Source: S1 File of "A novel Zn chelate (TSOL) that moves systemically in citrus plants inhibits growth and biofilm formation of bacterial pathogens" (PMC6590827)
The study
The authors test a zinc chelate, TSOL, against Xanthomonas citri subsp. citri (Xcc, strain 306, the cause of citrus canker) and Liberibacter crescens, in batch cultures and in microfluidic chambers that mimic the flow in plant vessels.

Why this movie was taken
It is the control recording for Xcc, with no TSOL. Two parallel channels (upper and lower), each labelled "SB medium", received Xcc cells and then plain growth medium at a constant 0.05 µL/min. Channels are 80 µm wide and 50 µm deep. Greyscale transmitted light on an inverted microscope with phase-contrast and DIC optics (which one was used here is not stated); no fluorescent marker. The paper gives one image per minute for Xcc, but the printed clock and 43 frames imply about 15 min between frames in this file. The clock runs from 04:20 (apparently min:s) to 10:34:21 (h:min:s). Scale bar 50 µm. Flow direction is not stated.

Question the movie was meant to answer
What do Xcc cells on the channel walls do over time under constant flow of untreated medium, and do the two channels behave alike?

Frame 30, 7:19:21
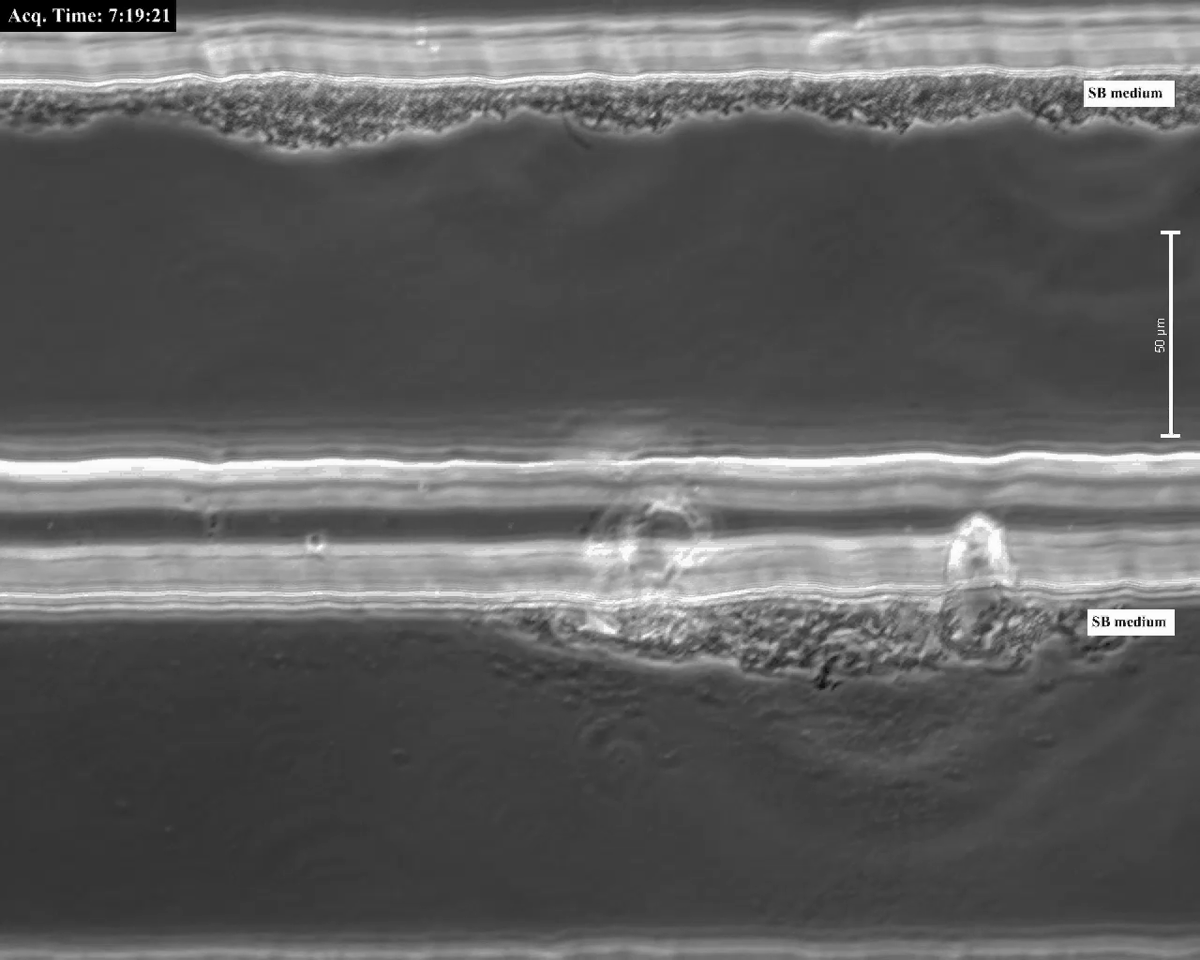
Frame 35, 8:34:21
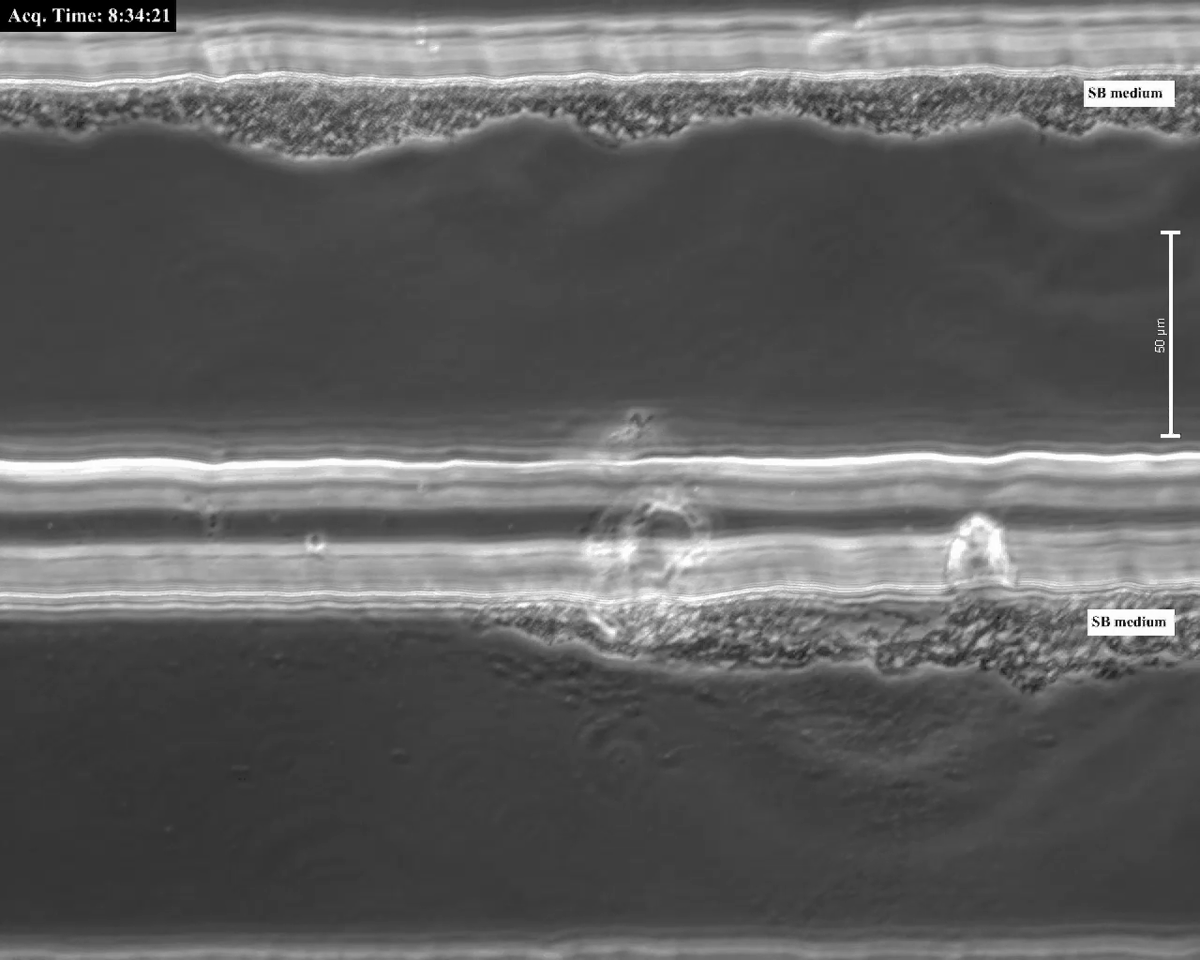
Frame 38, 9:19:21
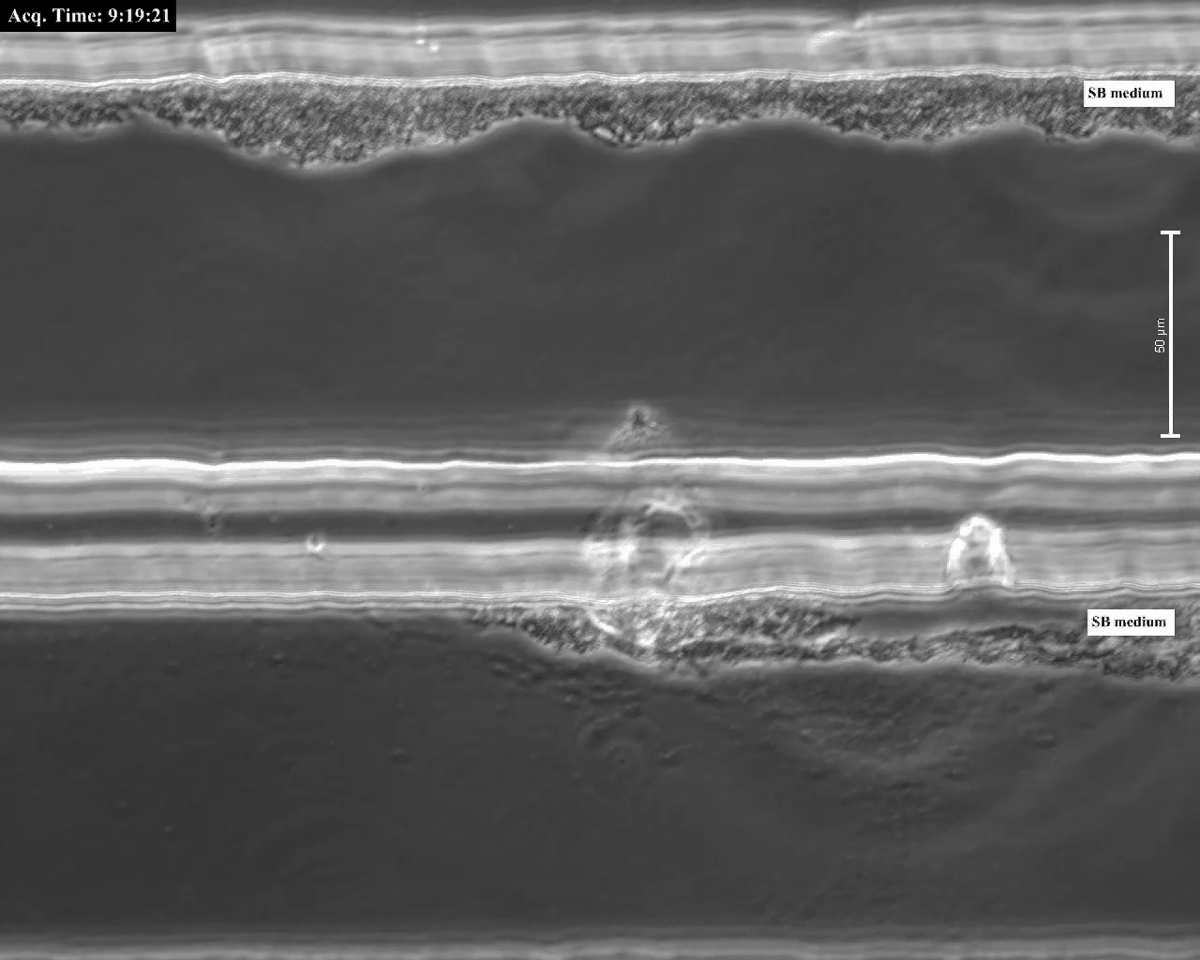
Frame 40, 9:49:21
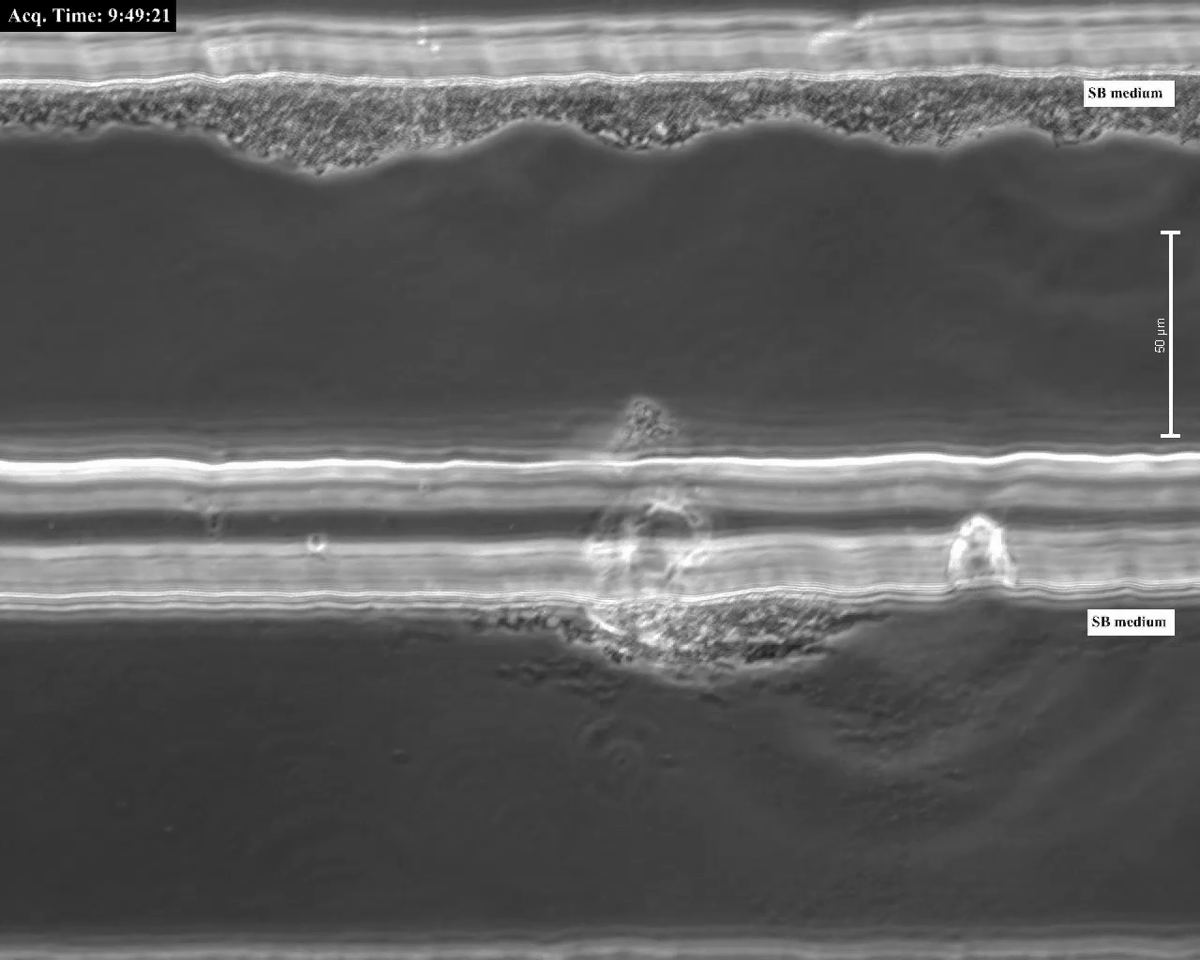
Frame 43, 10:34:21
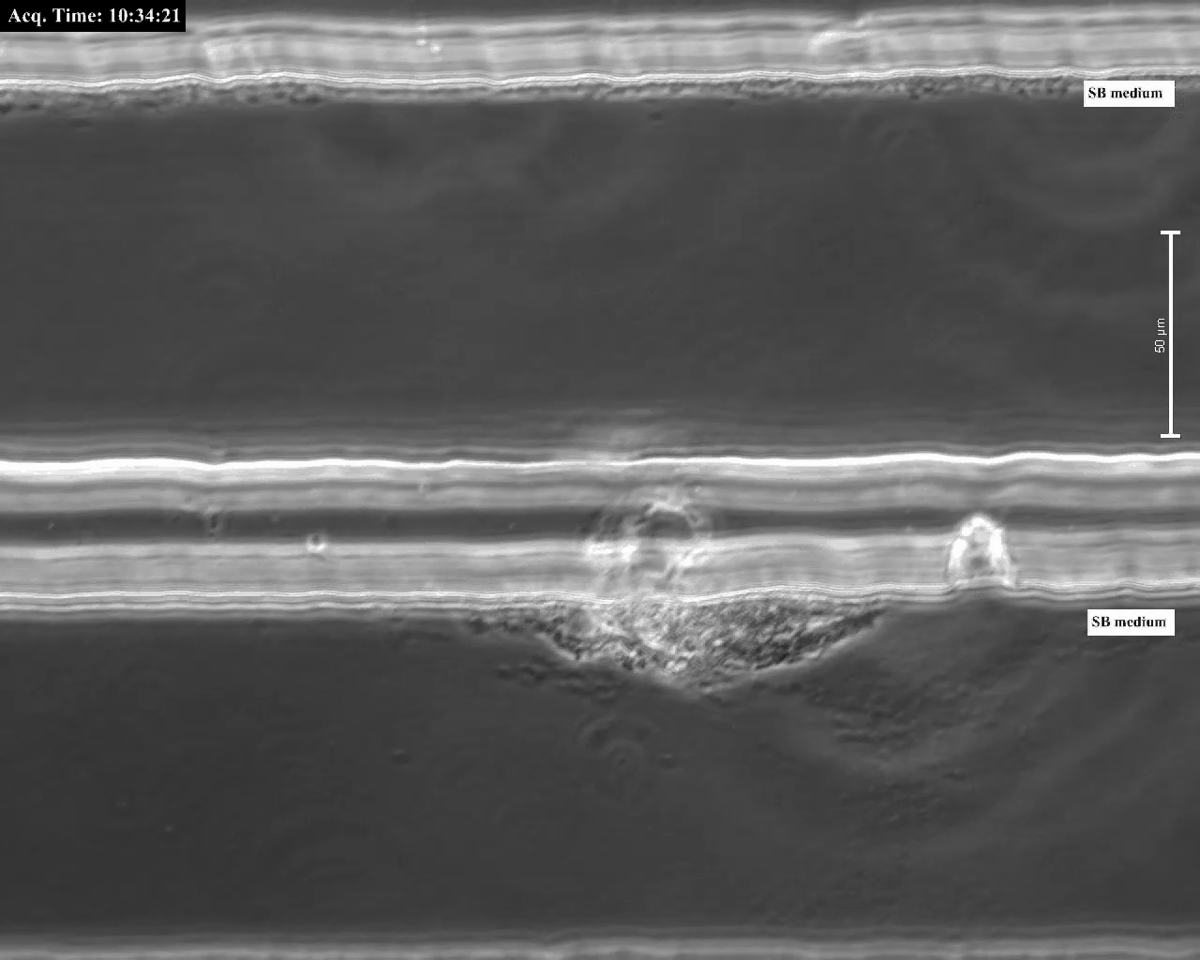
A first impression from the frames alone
The layer breaks near an even plane and returns to about its starting depth. Seen: before loss the layer is strongly uneven, about 26 µm at its deepest bulge and much thinner in the valleys. In the last frame a fairly even film about 3-5 µm deep remains along the view, close to the average depth of about 5 µm at the start, and the former bulges are hardly recognisable. Inference: the break followed a plane at a set distance from the wall, not a set fraction of local depth. The retained cells may be an older, better-bound founder layer, with matrix or adhesins differing from the material built during the movie. Lower shear close to the wall could also leave an even film without any biological layering. The loss falls between the last two frames, so handling at the end of the run cannot be excluded as a trigger.

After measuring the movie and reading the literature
Bacterial layer sloughs off, leaving thin film
Between the last two frames a thick, lumpy layer of citrus canker bacteria is swept off one channel wall, leaving a thin uneven film whose thickness matches neither the lost layer nor, place by place, the layer present ten hours earlier.

What could not be tested comes first: the cells carry no label, so their age is unknown; images are 15 min apart, so the break itself is unseen; and the movie ends at once, so persistence is unknown. This is one event.

The Xcc layer on the upper channel wall grows for over ten hours and is stripped in the last interval. Mean apparent depth climbs to 16.8 µm in frame 42 and falls to 5.5 in frame 43. Wall features stay in register and match at r=0.95, so it is not drift, refocusing or a splice. What is left does not scale with what was there: about 4.3 µm under former bulges, 4.7 under former valleys that had been 19 and 10 µm deep. Near-wall texture exceeds a cell-free wall in 26 of 26 blocks, so a film of cells does remain. To that extent the first reader is right.

Two parts fail or shrink. The film is thinner than it looks: a cell-free wall reads 3.05 µm by the same method because of its bright fringe, against 4.44 for the residue and 3.43 between x 340 and 560. How many bins exceed bare wall depends on threshold (10-14, 26-30 or 31-41 of 43), and the reference is a different wall. And it is not shown to be the starting layer. The full-grown layer kept the relief of frame 1 (r=0.60); the residue does not (r=0.10), and 30 of 43 bins are thinner than at the start. The near-wall pattern, stable in sampled neighbouring frames, drops to 0.04. Block matching gives 0.34 against a null of 0.27, slightly in favour of some retention, but frame 1 against 43 gives 0.36 and an intact layer over 90 min only 0.42, so that test is weak both ways.

The simplest account is sloughing by failure close to the wall. The opposite-wall clump of the same channel went in the same interval while the lower-channel clump stayed, which suggests a disturbance in that channel; trigger and mechanism are untested. Other losses, in the lower channel and S2, leave clumps plus bare-looking wall, but none was of a continuous layer.

In the passages and figures read, the paper does not report the loss. Flat, start-like remainders after sloughing under constant flow (PMC13669389) and basal remainders after erosion (PMC7889892) are known. Dye-labelled founder cells with minute-scale imaging would decide it.

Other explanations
1. Better-bound founder or basal layer retained (first reader), about 15%. For: cells remain in 26 of 26 blocks; residue does not follow former depth; base-layer strength is known in other biofilms; block match slightly above null (0.34 vs 0.27). Against: residue does not follow frame-1 relief (r=0.10) though frame 42 does (0.60); 30 of 43 bins thinner than the start; near-wall pattern not recognisably kept, while lower-channel patches that survive a loss reach 0.91, 0.95 and 0.90 (others in that set are 0.31-0.63). My test is weak: removing overlying cells changes phase texture, and the same match falls to 0.42 over 90 min in the intact layer. Cell age: untested.
2. Hydrodynamic only: near-wall cells spared without biological layering. Compatible with every measurement; overlaps the best explanation. Untested, no flow record.
3. Full removal then settling of new cells in up to 15 min, about 10%. For: pattern mostly new; dark spots just off the wall at x 80 and 655 in frame 43. Against: not seen; needs cells over the whole view (26 of 26 blocks).
4. End-of-run handling as trigger. Not excludable. Against its being needed: other losses occur mid-run (lower channel 16-17, 39-40; opposite-wall clump around 29-30).
5. Splice, drift or focus artefact, below 3%: clock continuous, wall r=0.95, drift 1 px or less.

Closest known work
Nearest, PMC13669389 (opened, passages): agent-based model with experiment, P. aeruginosa under constant flow; repeated growth and large sloughing, and after destructive sloughing the remainder is spread as at the start and flat. Same: constant flow, large abrupt loss, flat remainder, no founder layer needed. Differs: species, mainly simulated; here the remainder does not match the start bin by bin.
PMC7889892 (opened, passages): Chlorella films grown at 1 mPa lost >70% of biovolume in an erosion test and 'only a basal layer remained'; cites bacterial basal layers resistant to detachment. Same: thin wall remainder. Differs: alga, imposed shear, confocal profiles.
PMC5658628 (opened, passages): staphylococcal films fail cohesively under mechanical shearing.
Not opened: PMC3856045, PMC12844980 (openings only).
Left as new: one example in X. citri; ten title/abstract searches gave no report of it (e.g.).

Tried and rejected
First draft said 'almost to bare wall'; withdrawn, since texture above bare wall is in 26 of 26 blocks. First wall line jumped between fringes and inflated bare-wall values; redone. Thresholds 15, 20, 30 agree on direction but not on how much residue exceeds bare wall; at 15 the bare reading (4.2±1.05) overlaps the residue (4.98). Automatic clump areas were dominated by fringes for the opposite-wall clump; its loss is by eye. The lower-channel part of a check crashed; rerun in a check. The -150 px null in a check is invalid (edge clipping), dropped. Lower-channel depths at x 1010-1075 are unreliable (label, wall brightness). By the scale bar the channel is about 92-95 µm wide against 80 stated, so µm carry about 15% uncertainty.

